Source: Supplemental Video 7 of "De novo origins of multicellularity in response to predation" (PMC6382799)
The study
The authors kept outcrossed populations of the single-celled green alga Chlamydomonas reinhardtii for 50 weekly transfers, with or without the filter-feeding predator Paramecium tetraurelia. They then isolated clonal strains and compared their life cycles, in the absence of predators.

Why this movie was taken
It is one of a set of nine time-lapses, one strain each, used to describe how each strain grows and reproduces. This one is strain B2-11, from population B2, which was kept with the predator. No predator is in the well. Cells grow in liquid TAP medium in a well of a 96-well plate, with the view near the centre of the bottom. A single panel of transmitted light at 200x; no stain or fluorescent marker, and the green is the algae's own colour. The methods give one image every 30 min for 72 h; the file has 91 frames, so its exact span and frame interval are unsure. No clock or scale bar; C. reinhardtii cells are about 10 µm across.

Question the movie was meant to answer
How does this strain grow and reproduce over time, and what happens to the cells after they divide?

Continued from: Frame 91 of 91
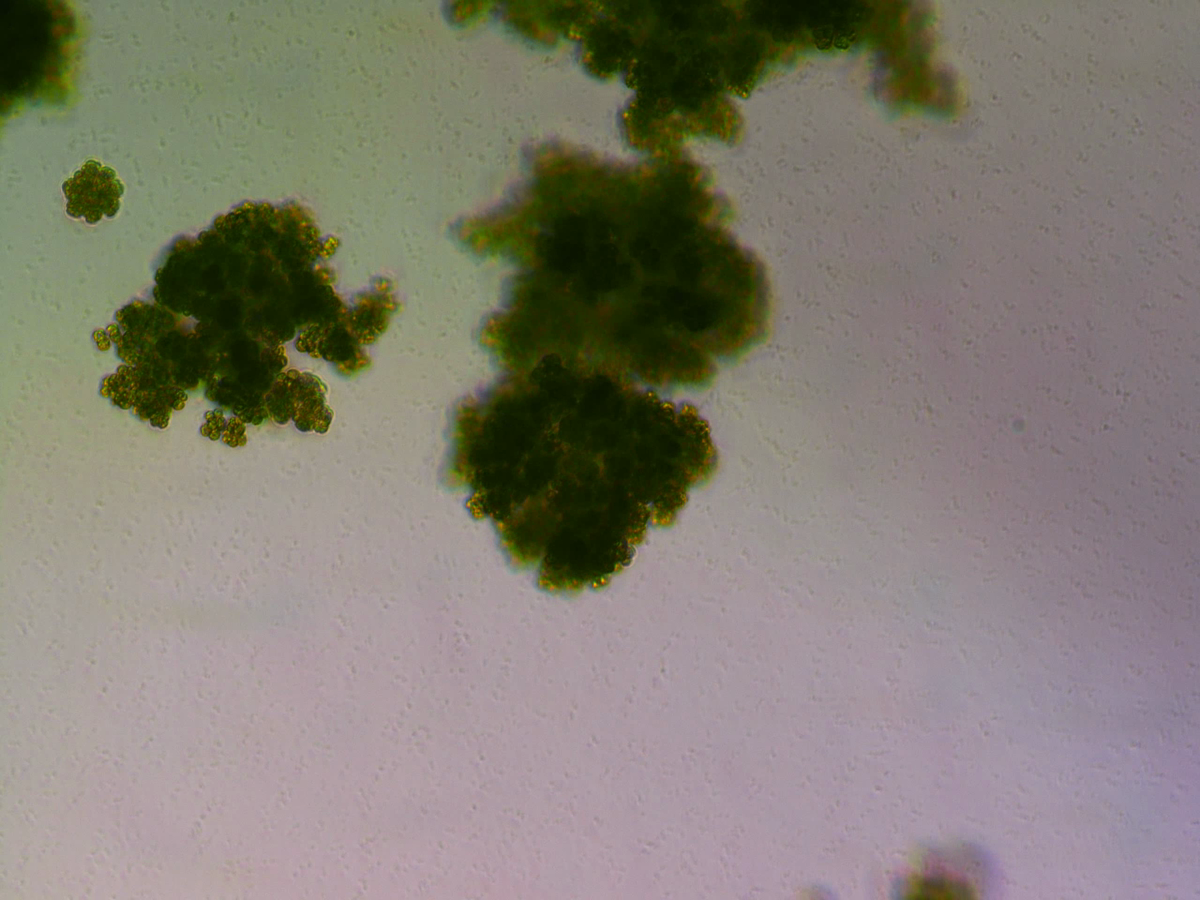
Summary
This strain grows as clonal colonies: cells enlarge on light and acetate, divide, and mostly keep their daughters attached. It is already in compact groups at frame 1. In the touching pair, large cells give way to many smaller ones from about frame 5 to 8, and these regrow in place by frame 22. The isolated colony follows only a few frames later: its five large rim cells cleave at frames 8 to 12, and further rounds follow from about frames 23 to 31 and 44 to 48, less synchronously. As families crowd one another, colonies become lobed: a string of cells loosens from about frame 48, becomes a necked knob by frame 53, and a lobe shifts abruptly at frames 66 to 67. A small body appears beside the side-edge colony at frame 43, stands clear by about frame 52, then grows as fast as the colonies, more than doubling its width to become a lobed young colony at frame 91. The isolated colony ends roughly eight times wider than it began. Incompletely digested mother walls probably hold cells together, as in mutants whose slow wall digestion leaves cells grouped (PMC11638089), but neither walls nor lytic enzyme are seen. Real times are uncertain, so frame numbers are safest.

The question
The movie answers partly. It clearly shows repeated growth and division with daughters retained: compare frames 7, 12, 22, 34 and 48 in the isolated colony. Colonies enlarge without visible recruitment of cells, and the nested families at frame 34 support clonal growth over aggregation. Reproduction of the group itself is less certain. The body beside the side-edge colony behaves as a viable multicellular propagule, but it emerged from behind a colony mostly out of view, so its parent is unproven. The lobes of the isolated colony never clearly detach. No wholesale hatching is seen. In another movie of the set (Supplemental Video 1), settled single cells fill the field and are plainly visible, so a large release that settled should have shown here; a few swimmers could still be missed. Earlier work on population B2 described daughters held inside the parental wall and a small number of motile single-celled propagules (PMC5790280); none is identified here. The attachment mechanism, the cell numbers and the effect of predator history cannot be read from this one strain.

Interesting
First, colonies open into lobes and knots on narrow necks (frames 48 to 91), so breakage may follow boundaries between cell families. I am moderately confident. Faster three-dimensional imaging with lineage tracking and a wall stain would show whether old mother walls set the break points; adding lytic enzyme would test whether walls hold the cells.

Second, the isolated colony widens by about 2.6% per frame until about frame 52, then about 2.2%, and only about 1.5% after frame 67. Self-shading or poor nutrient supply inside large colonies, or depletion of the whole medium, could cause this. The small detached body still widens by nearly 2% per frame late on, which leans toward a colony-size effect, but growth in depth, focus and lighting changes keep confidence low to moderate. Chlorophyll or cell counts under varied light and fresh medium would test it.

Third, fine specks show in the medium from about frame 61, when the lighting changes, and grow clearer and denser by frames 80 and 91. Many keep their positions between frames, so they lie on the well bottom rather than swim. They could be settled bacteria using TAP acetate, shed wall material, or well-bottom texture made visible by lighting and focus. Confidence is low. Plating, DNA staining and cell-free control wells would separate these.

